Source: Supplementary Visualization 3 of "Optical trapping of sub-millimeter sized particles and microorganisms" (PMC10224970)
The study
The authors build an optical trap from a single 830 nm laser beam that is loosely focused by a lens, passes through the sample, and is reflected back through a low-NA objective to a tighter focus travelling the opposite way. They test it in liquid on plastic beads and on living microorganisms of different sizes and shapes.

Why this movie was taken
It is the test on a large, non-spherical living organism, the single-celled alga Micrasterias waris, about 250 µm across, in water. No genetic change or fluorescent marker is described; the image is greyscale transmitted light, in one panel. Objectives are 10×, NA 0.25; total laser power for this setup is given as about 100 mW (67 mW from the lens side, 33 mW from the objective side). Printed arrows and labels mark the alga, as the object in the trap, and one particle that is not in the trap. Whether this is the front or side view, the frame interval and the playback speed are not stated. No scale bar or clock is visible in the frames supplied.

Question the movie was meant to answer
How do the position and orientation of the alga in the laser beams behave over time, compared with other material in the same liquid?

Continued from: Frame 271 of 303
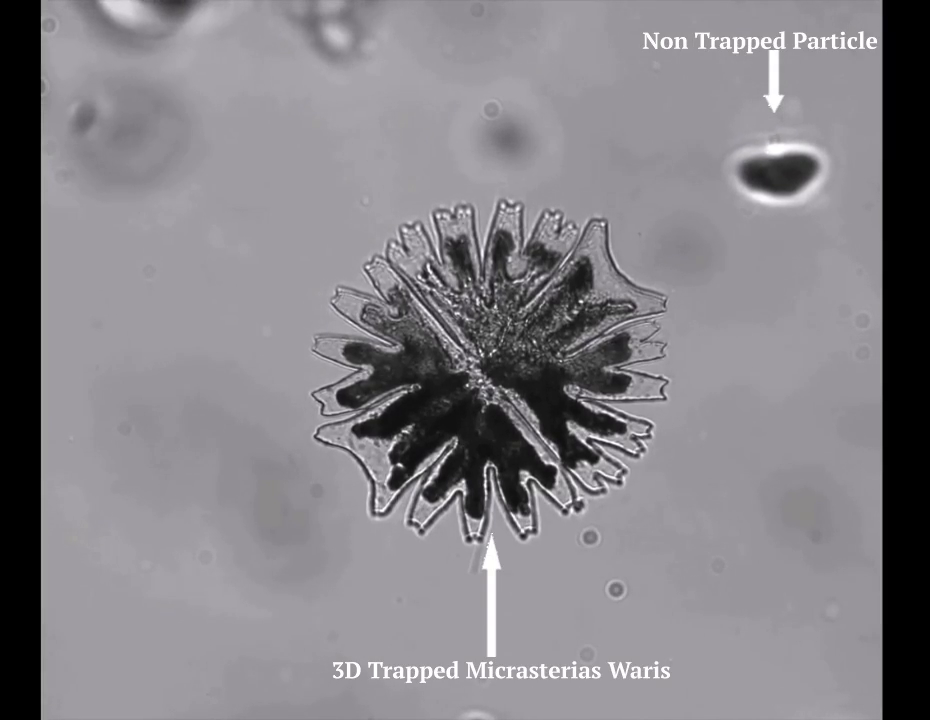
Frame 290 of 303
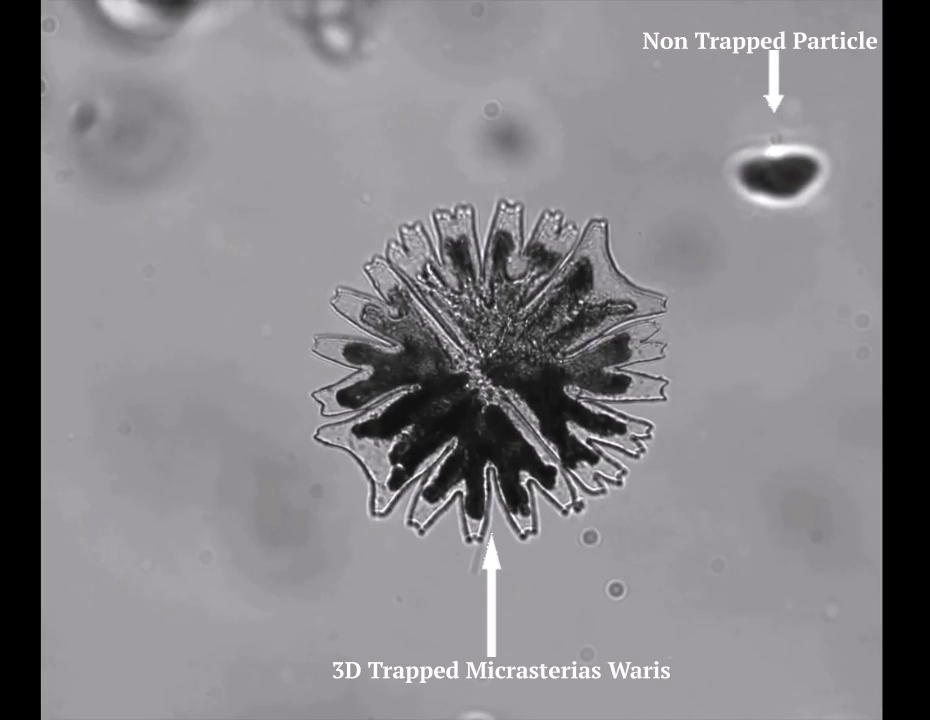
The alga stays broadside and very nearly at rest: it shifts by about 0.3 µm in the particle's direction, with cleft and chloroplast arms otherwise unchanged. The free particle creeps on by roughly 1.3 µm, if the cell is 250 µm across. That brings the particle's total to about 18.5 µm, still in one direction and without jumps, so the weak drive behind it has not let up. The specks in the water still move the other way.

The grey feature above the particle's notch now shows as a small partial ring. It stays in place while the halo withdraws, as a fixed speck on the optics or chamber would, rather than debris trailing the particle. The particle itself shows no turn.

The alga's tiny shift is against the motion of the nearby specks, so they give no sign that the water is carrying it. It could be a slight change in the trap's balance, slippage at a surface or a small disturbance of the apparatus. Its steadiness still fits both optical restraint and contact with a wall.

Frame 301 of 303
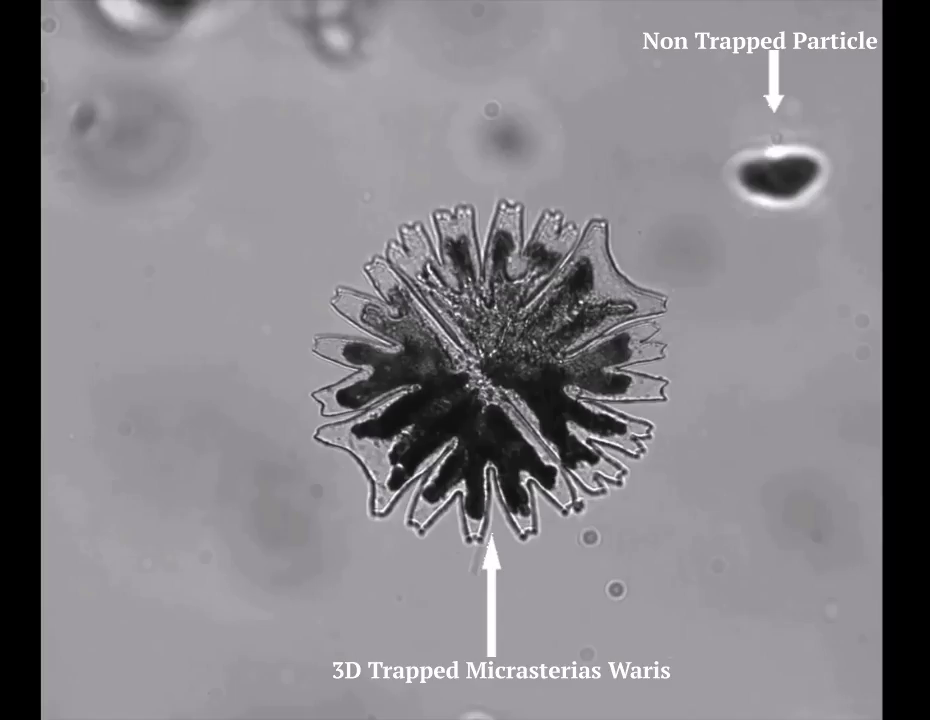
The alga ends the movie almost as it began, broadside and in place to within about 1 µm, while the free particle creeps about 0.6 µm further in its usual direction, if the cell is 250 µm across. The small ring above the particle's notch is now almost completely uncovered and has not moved, which supports both continued slow drift and the reading of the ring as a fixed speck.

The alga's lobe tips limit how far it can have turned: its in-plane angle ends about a tenth of a degree from where it started. Its outline has lengthened by about 0.3%, nearly 1 µm, along the drift axis but not across it. In a rigid-walled cell that most likely means a slow tilt toward the fully broadside position, of at most about 5 degrees. A tilt this small barely affects sharpness.

The chloroplast arms remain extended, with no gross stress response. Over the movie, then, the alga keeps its position and orientation while the particle drifts about 19 µm one way and small specks in the water drift some 10-17 µm the other; whether light or a surface holds it remains untested here.

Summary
*Micrasterias* is a flat, rigid-walled cell of two semicells joined at an isthmus. Vegetative desmids have no flagella and move only slowly, by secreting mucilage that swells (PMC4940373), so liquid and gravity mostly decide where a suspended cell goes. Here, opposed 830 nm beams are meant to supply a counterforce. From frame 1 to frame 301 the alga stays broadside, moving less than about 1 µm if it is 250 µm wide, and turning in the plane by only about a tenth of a degree.

The unheld particle creeps one way throughout, at a nearly constant rate and without measurable rolling: about 6.5 µm by frame 106, 12 µm by frame 191, 16 µm by frame 256 and 19 µm by the end. Several large blurred bodies move the same way by roughly 18-21 µm. Small specks across the field, including some beside the alga, move 10-17 µm the opposite way. The alga follows neither group and shows no gross stress response. Real durations are unknown because there is no clock.

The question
The movie answers this partly. Frames 1, 106, 191, 256 and 301 clearly show that the alga keeps its position and in-plane angle while both larger and smaller unheld material drifts past. Its outline lengthens steadily by about 0.3% along the drift axis, which suggests a slow tilt of at most about 5 degrees.

The opposed motions argue against one shared flow or a simple movement of the whole chamber. Larger, denser bodies sinking through a slow counterflow would explain them, as would flow that reverses with depth. In the bead movie from the same study, unheld beads move past a stationary cuvette wall while one small speck moves the opposite way, which makes settling more likely here too. The nearly equal speeds of the large bodies are not what settling of unlike sizes predicts, so this stays open.

The frames do not show why the alga stays. "3D trapped" is the authors' label; these frames show no release, no steering and no clear support against gravity, and contact with a wall remains possible. Turning the beam off, or moving the stage deliberately, would settle it.

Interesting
First, the semicells differ: one has densely filled chloroplast arms, while the other is patchy and granular in every frame. The difference is clear, its cause uncertain. It could reflect a younger semicell, local damage or stored material. Chlorophyll fluorescence, a viability stain and following the cell through division would help.

Second, a faint slanted rod or streak lies just beyond one lobe tip, beside the printed arrow, and persists. It ends shifted by nearly the same sub-micrometre amount as the alga, while neighbouring rings stay fixed, so it is probably attached to the cell rather than a mark on the optics. It might be extruded mucilage, which could tether the cell, or an attached filament; my confidence is low. India ink or a lectin stain, and moving the stage, would test this.

Third, the chloroplast arms keep their reach throughout, so no gross retraction accompanies the recording. That does not establish health: exposure time is unknown and a damaged cell could also look still. Comparing cytoplasmic streaming, photosynthetic yield and later division in exposed and unexposed cells would show whether the light is tolerated.

